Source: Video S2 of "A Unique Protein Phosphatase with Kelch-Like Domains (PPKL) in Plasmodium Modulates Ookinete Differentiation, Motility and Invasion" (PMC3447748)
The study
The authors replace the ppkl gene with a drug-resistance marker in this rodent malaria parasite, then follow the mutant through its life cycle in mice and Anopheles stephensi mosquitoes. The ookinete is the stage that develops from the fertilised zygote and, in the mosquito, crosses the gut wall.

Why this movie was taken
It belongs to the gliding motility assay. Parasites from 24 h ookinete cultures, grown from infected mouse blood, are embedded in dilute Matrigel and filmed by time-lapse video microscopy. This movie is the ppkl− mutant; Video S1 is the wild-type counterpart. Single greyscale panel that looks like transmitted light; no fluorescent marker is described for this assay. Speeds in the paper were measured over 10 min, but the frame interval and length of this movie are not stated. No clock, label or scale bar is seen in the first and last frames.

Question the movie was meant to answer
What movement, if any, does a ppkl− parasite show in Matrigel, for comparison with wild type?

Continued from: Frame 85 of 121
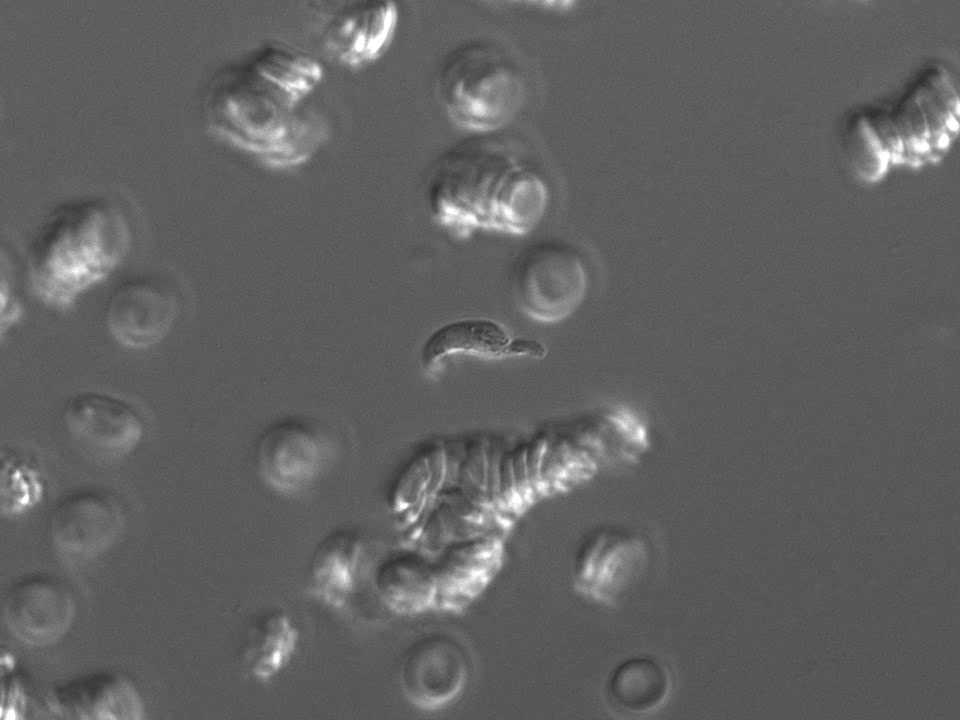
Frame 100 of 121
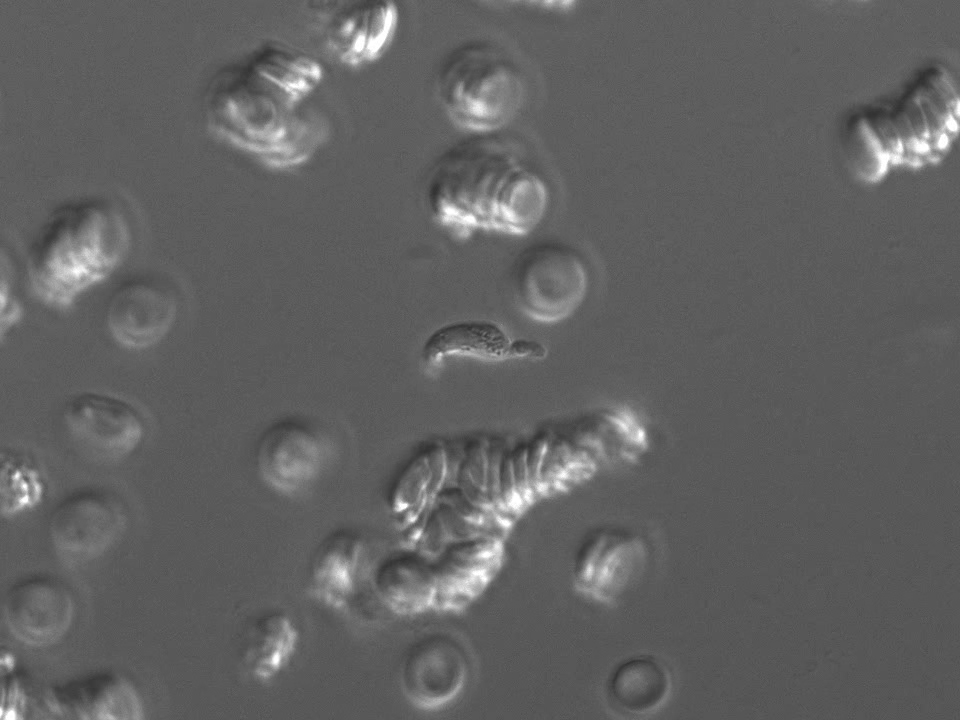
The mutant still does not glide. The lobe end creeps on in the same slow return, by only about two hundredths of a red-cell diameter relative to the neighbouring red cells, while the bent tip hardly changes place; no new step occurs.

Its cytoplasm continues to rearrange. The granules shift along the rear of the broad body and end as a denser, speckled group against the constriction, where the body again looks fuller and the slender lobe stands out as a separate bead. The bright point at the bent tip returns early and is clear by the end. Earlier it grew faint when the granules packed against the neck, so the two features do not follow one fixed sequence. That weakens my idea of a cell passing repeatedly through a few set tilts, and suggests loosely independent cytoplasmic movement and slight rocking, either of which could be passive.

The fluid cytoplasm and persistent neck fit a stably misshapen cell that makes no productive traction, but they do not locate the defect in adhesion, motor or cortex.

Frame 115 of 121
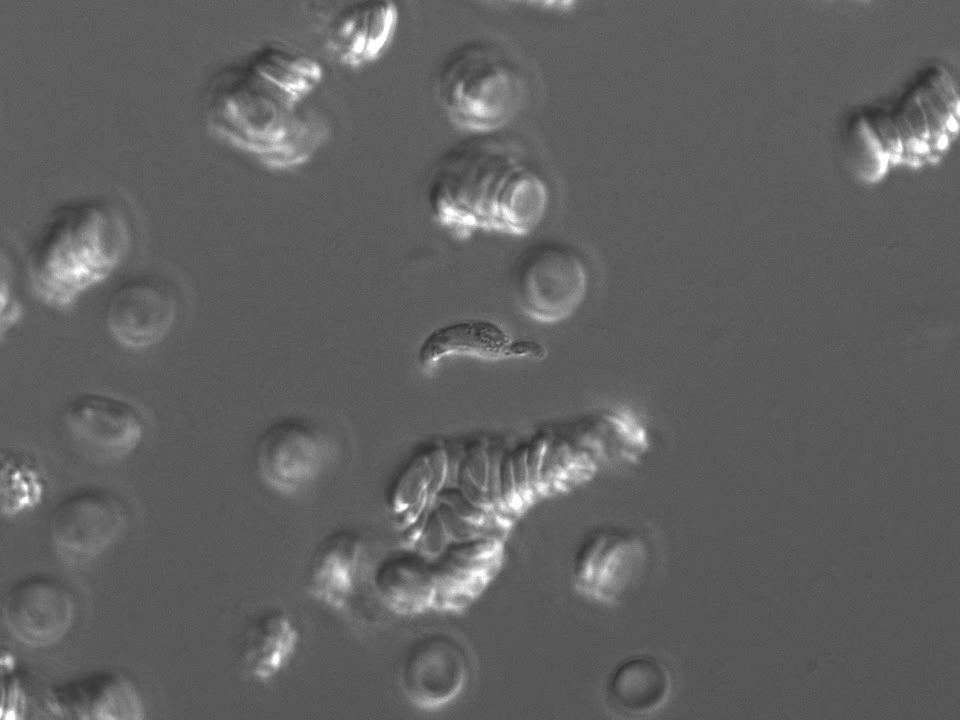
The mutant makes another small movement toward its bent tip without gliding. It first creeps slightly further toward the lobe end. Then, over about nine frames, the bent tip and its attached blurred material move outward by nearly a tenth of a red-cell diameter. The rear of the body follows by about half as much and the slender lobe by less, while the neighbouring red cells stay put. The cell therefore stretches or unbends slightly rather than being carried forward as a whole; a gliding ookinete would keep advancing at both ends.

At about the same time, the granules leave their packing against the constriction and form a rounded group higher and farther back in the body, with darker granules more visible near the bent tip. The shoulder now slopes more gently into the lobe. These linked changes fit a small tilt alongside cytoplasmic movement. The contours within the nearby red-cell stack alter only gradually, with no step to match, so the parasite's move is its own or that of the gel just around it. The neck persists, and nothing shows productive motor force.

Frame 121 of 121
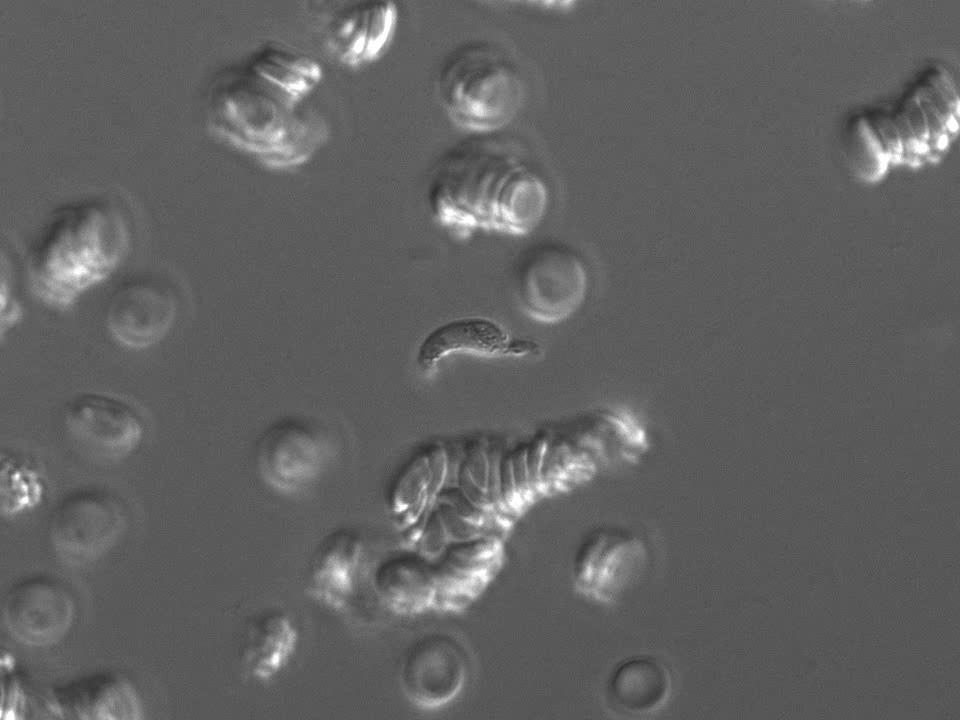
The mutant ends the recording with one more small jerk and no glide. Early in this interval the broad body begins to swing toward its convex side, and by the end the neck and slender lobe have been drawn toward the bent tip by about a twentieth of a red-cell diameter, while the red cells show no such step. The bright point at the tip fades, the body's back becomes more arched with a steeper shoulder, and the lobe's far end loses its crisp outline, so the lobe has probably tipped slightly out of focus. The rounded granule group breaks up and the granules settle toward the rear of the body.

Across the movie the constriction and the position among the red cells persist, and each small shift has been followed by recovery or change of direction, so no sustained traction reaches the gel. A poorly organised cortex could account for the misshapen body, but it need not by itself stop gliding: ookinetes lacking the cortical protein IMC1h are also misshapen and constrict, yet glide at about half normal speed (PMC3402405). Failed adhesin secretion, an inactive motor or a more severe apical defect therefore remain possible. One cell at an unknown frame interval cannot give a speed or represent the population.

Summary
An ookinete normally glides by secreting adhesins from its apical end and drawing them rearward with an actin-myosin motor anchored to the inner membrane complex beneath its surface. This single ppkl− parasite never turned any such activity into a sustained glide. Times can only be given as frames. From frame 1 it was elongated but misshapen: a broad, bent body narrowed abruptly into a slender lobe, and that neck persisted to frame 121. The largest displacement, mostly before about frame 30, was drift shared with the red cells. On top of it the cell made small movements that the red cells did not share. The body swung sideways on the neck at frames 27–31; the whole cell stepped toward the bent tip at 64–70 and crept back by 106; and from 106 to 121 the bent tip moved out, followed by the lobe. Each was under about a tenth of a red-cell diameter, and both ends finished within about a twentieth of where they began. Granules kept regrouping near the neck, and a bright point at the bent tip came and went, so the cytoplasm was probably fluid and the cell tilted or flexed slightly.

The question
This ppkl− parasite shows no sustained gliding, corkscrewing or forward progress in Matrigel, only jerks and flexing of a small fraction of its length. In the wild-type movie (Video S1, also 121 frames, at similar magnification), a smooth crescent-shaped ookinete turns repeatedly, passes out of and back into focus and travels roughly ten red-cell diameters. The contrast is stark for these two cells. It remains one cell of each kind, with no stated interval or scale, and cannot separate failed adhesion, motor force or cortical organisation, nor give the frequency in the population. Slow focus change also contributes to late contrast: the stacked red cells sharpen gradually.

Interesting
1. The neck and lobe persist, and the body pivots there (frames 27–31) while the lobe moves much less. PPKL may help organise the cortical skeleton, leaving a weak hinge, or outgrowth may have stalled. A later Toxoplasma study finds that PPKL loss makes cortical microtubules fragile, and cites earlier work in Plasmodium in which apical microtubules come away from the inner membrane complex (PMC10746186). I am confident of the shape and pivot, unsure of the cause here. Electron microscopy, labelling of inner membrane complex proteins and tubulin during zygote elongation, and ppkl complementation would test it.

2. The lack of travel is probably not explained by shape alone. Misshapen IMC1h-mutant ookinetes still glide at about half speed (PMC3402405), whereas P. yoelii ookinetes lacking the apical ring protein APR2 slow to about a sixth, and those lacking the adhesin CTRP stop completely (PMC9719560). An apical or secretion defect is a reasonable guess; this movie shows neither. Staining for CTRP secretion and the apical ring in ppkl− ookinetes would distinguish them.

3. The step toward the bent tip at frames 64–70 is quick and its return by 106 slow. This could be brief motor force pulling against elastic gel, or sudden give in the gel; the still red cells rule out shared drift. My confidence in traction is low. Longer timed filming with embedded beads, actin inhibition and an apical marker would test it.

